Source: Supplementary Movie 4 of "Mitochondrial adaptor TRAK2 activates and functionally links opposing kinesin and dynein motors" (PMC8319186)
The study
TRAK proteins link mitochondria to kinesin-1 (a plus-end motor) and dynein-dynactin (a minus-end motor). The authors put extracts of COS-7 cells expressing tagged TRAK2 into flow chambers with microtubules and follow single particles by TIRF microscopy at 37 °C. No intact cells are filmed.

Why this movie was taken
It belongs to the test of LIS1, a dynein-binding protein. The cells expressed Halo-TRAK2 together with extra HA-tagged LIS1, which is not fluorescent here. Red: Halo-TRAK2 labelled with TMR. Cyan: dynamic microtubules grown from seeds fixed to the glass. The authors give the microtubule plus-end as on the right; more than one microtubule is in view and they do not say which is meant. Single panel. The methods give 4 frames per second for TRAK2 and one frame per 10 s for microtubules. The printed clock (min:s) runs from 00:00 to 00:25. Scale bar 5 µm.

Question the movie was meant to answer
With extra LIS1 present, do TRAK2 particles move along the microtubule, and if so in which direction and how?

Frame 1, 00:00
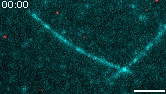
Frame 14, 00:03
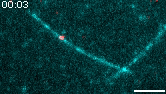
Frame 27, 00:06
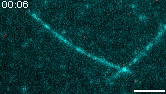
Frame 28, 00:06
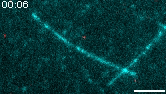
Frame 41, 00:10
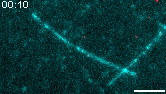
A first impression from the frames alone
The only directed TRAK2 run goes away from the growing tip at about 3.5-4.5 µm/s, unusually fast for dynein. Seen: one bright TRAK2 complex covers about 7 µm in roughly 2 s with no reversal, away from the tip that later lengthens by 3 µm. My re-measurement gives about 2.3 µm between frames 12 and 14, 1 µm between 14 and 15 and 2.7 µm between 15 and 18, so it may slow slightly before stopping. The clock is self-consistent: the displayed microtubule image changes at frames 28 and 68, 40 frames apart, exactly what 4 frames/s and one microtubule image per 10 s predict. This makes a simple mislabelling of only one channel less likely. Known: purified dynein-dynactin with a TRAK2 fragment moves at about 0.9 µm/s (PMC10011603), and LIS1 speeds dynein by 60-175% in another purified system (PMC5413349), which is not enough alone. Inference: a multi-dynein team, a dynein/LIS1 state found only in extract, or gliding bursts between brief attachments might produce it. Only one run exists and there is no matched control.

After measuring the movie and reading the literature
A fast TRAK2 run within the published range
One bright TRAK2 particle (1 run of 1 in this movie) travels about 7 µm away from the growing microtubule tip at nearly 4 µm per second by the printed clock, but the paper already plots a few runs almost this fast, and its movies' printed clocks cannot be trusted enough to make more of a single run.

What cannot be tested here comes first: true frame times, the motor carrying the particle, and how many motors it has. One run, in one movie, supports everything below.

The run is real. A bright TRAK2 spot appears beside the middle of the long microtubule at frame 10 and moves toward the far end in eight one-way steps, stopping at frame 18. It covers 7.3 µm in a nominal 2.0 s: 3.6 µm/s overall, about 4.0 without the first step, easing from 4.6 to 3.4. It moves away from the tip that later lengthens by 0.7 and then 3.0 µm, so minus-end direction is well supported. In frames 10-12 it sits about 0.5 µm off the drawn filament, but frames 13-18 alone still give 3.9 µm/s.

It is fast for this system but not outside what the authors plot. Their LIS1 histogram (135 minus-end runs, mean 1.6 ± 0.6) has small isolated bars near 3.2, 3.4 and 3.8 µm/s, and 23% of runs exceed 2 µm/s. The same panel holds the comparison without LIS1. The run sits at or near the extreme of that distribution; my whole-run mean falls in an empty bin, so I cannot say it is the event in the top bar. In the other LIS1 panels wild-type runs stop at or a little above 3. Loss of dynein, dynactin or the CC1-Box cuts minus-end runs, so dynein is the likely motor. The authors already propose a second dynein, and single dyneins in human axons span 0.3-5.0 µm/s.

The first reader's clock argument is weaker than it looks. The 40-frame spacing of cyan images is confirmed but fixes only a ratio; in other movies with the same style of clock it is 4 or 32 frames. Movie 1 is uneven: 1.2 px per frame within bursts of four, 7.0 px across hidden gaps, a false 4.5 µm/s. Movie 4 has no such grouping and its ratio matches the Methods, so I favour the stated rate. Against it stand an 18 µm/min tip advance, unmatched by Movie 1 or 5, and a moving spot with no blur. For it, the two filaments' tips jump in different intervals.

Verdict: observation confirmed at the printed clock. Tail of the published LIS1-dynein distribution, about 70%; time-base error, about 25%. A separate high-speed state is possible but unsupported. The by-product is a caution: do not take speeds from these printed clocks, Movie 1 especially.

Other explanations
(1) Real frame interval longer than 0.25 s, about 25%. For: all are stamped about 4 fps, yet the cyan image changes every 4 frames in Movie 1, 32 in Movies 2 and 5 and 40 in Movie 4. Movie 1's particle moves 1.2 px per frame inside 4-frame bursts and 7.0 px across each hidden gap, a false 4.5 µm/s, about the size of Movie 4's steps. The 2.99 µm tip advance in a nominal 10 s (18 µm/min) is fast; Movie 1's tip gains 0.3-0.8 µm per nominal 10 s, and no Movie 5 tip advances by anything comparable (0.5 µm or less per interval). The moving spot has no blur. Against: Movie 4 steps are even, without 4-frame grouping; 40:1 matches the Methods' 4 fps and 10 s exactly; the first tip interval is only 0.72 µm, and the second filament's lower-left tip moved more in the first interval (1.5 µm) than the second (0.5), so no common clock factor; the paper's own kymographs show step-like tip changes; new spots survive to the next frame 0.40 of the time (n = 45), as in Movies 2, 3 and 5 (0.40, 0.38, 0.45; weak). A clock error would also affect any speed the authors took from the same file. (2) Gliding or diffusive bursts, about 3%: eight one-way steps at near-constant speed argue against it. (3) Wrong polarity, plus-end kinesin run, about 2%: the right tip grows; plus-end speeds average 1.0 ± 0.2 µm/s with LIS1. (4) Different particles in successive frames: unlikely, given even steps and steady brightness in frames 13-18.

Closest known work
Nearest: PMC8319186, the source (opened): same assay and condition, speed distribution reaching about 3.8 µm/s. Left as new: nothing beyond one run at or near the top of that distribution. PMC10896695 (opened, passages): single Halo-dynein in human iNeuron axons, retrograde 0.3-5.0 µm/s, mean 1.76; same top speeds, but in axons and not TRAK2. PMC5413349 (opened, passages): LIS1 raises dynein-dynactin-BICD2N mean velocity by 60-175%; purified, another adaptor. PMC10011603 (opened, passages): purified dynein-dynactin-TRAK2(1-400), 870 nm/s; fragment, no extract, temperature not established by me. PMC13016606 (opened, passages): about 1.2 µm/s in HeLa cells, read as double dynein. PMC10798859 (opened, passages): 1.2 ± 0.7 µm/s in HeLa cells. PMC6056235 (abstract only): two dyneins on BicD go faster than one.

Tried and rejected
Motion blur as an independent clock: none found, small blur undetectable, exposure time not found in the paper; inconclusive. Tip growth as a clock: Movie 4's second interval is far faster than in Movies 1 and 5, but its two tips jump in different intervals; inconclusive, leaning against the printed clock. Spot survival as a clock: too few events. Hidden bursts as in Movie 1: no 4-frame grouping in Movie 4. Matching the run to a Fig. 2c kymograph: no obvious match. Matching it to the 3.8 bar: depends on whether the first step is counted. Brightness as evidence for a cluster: clipped.

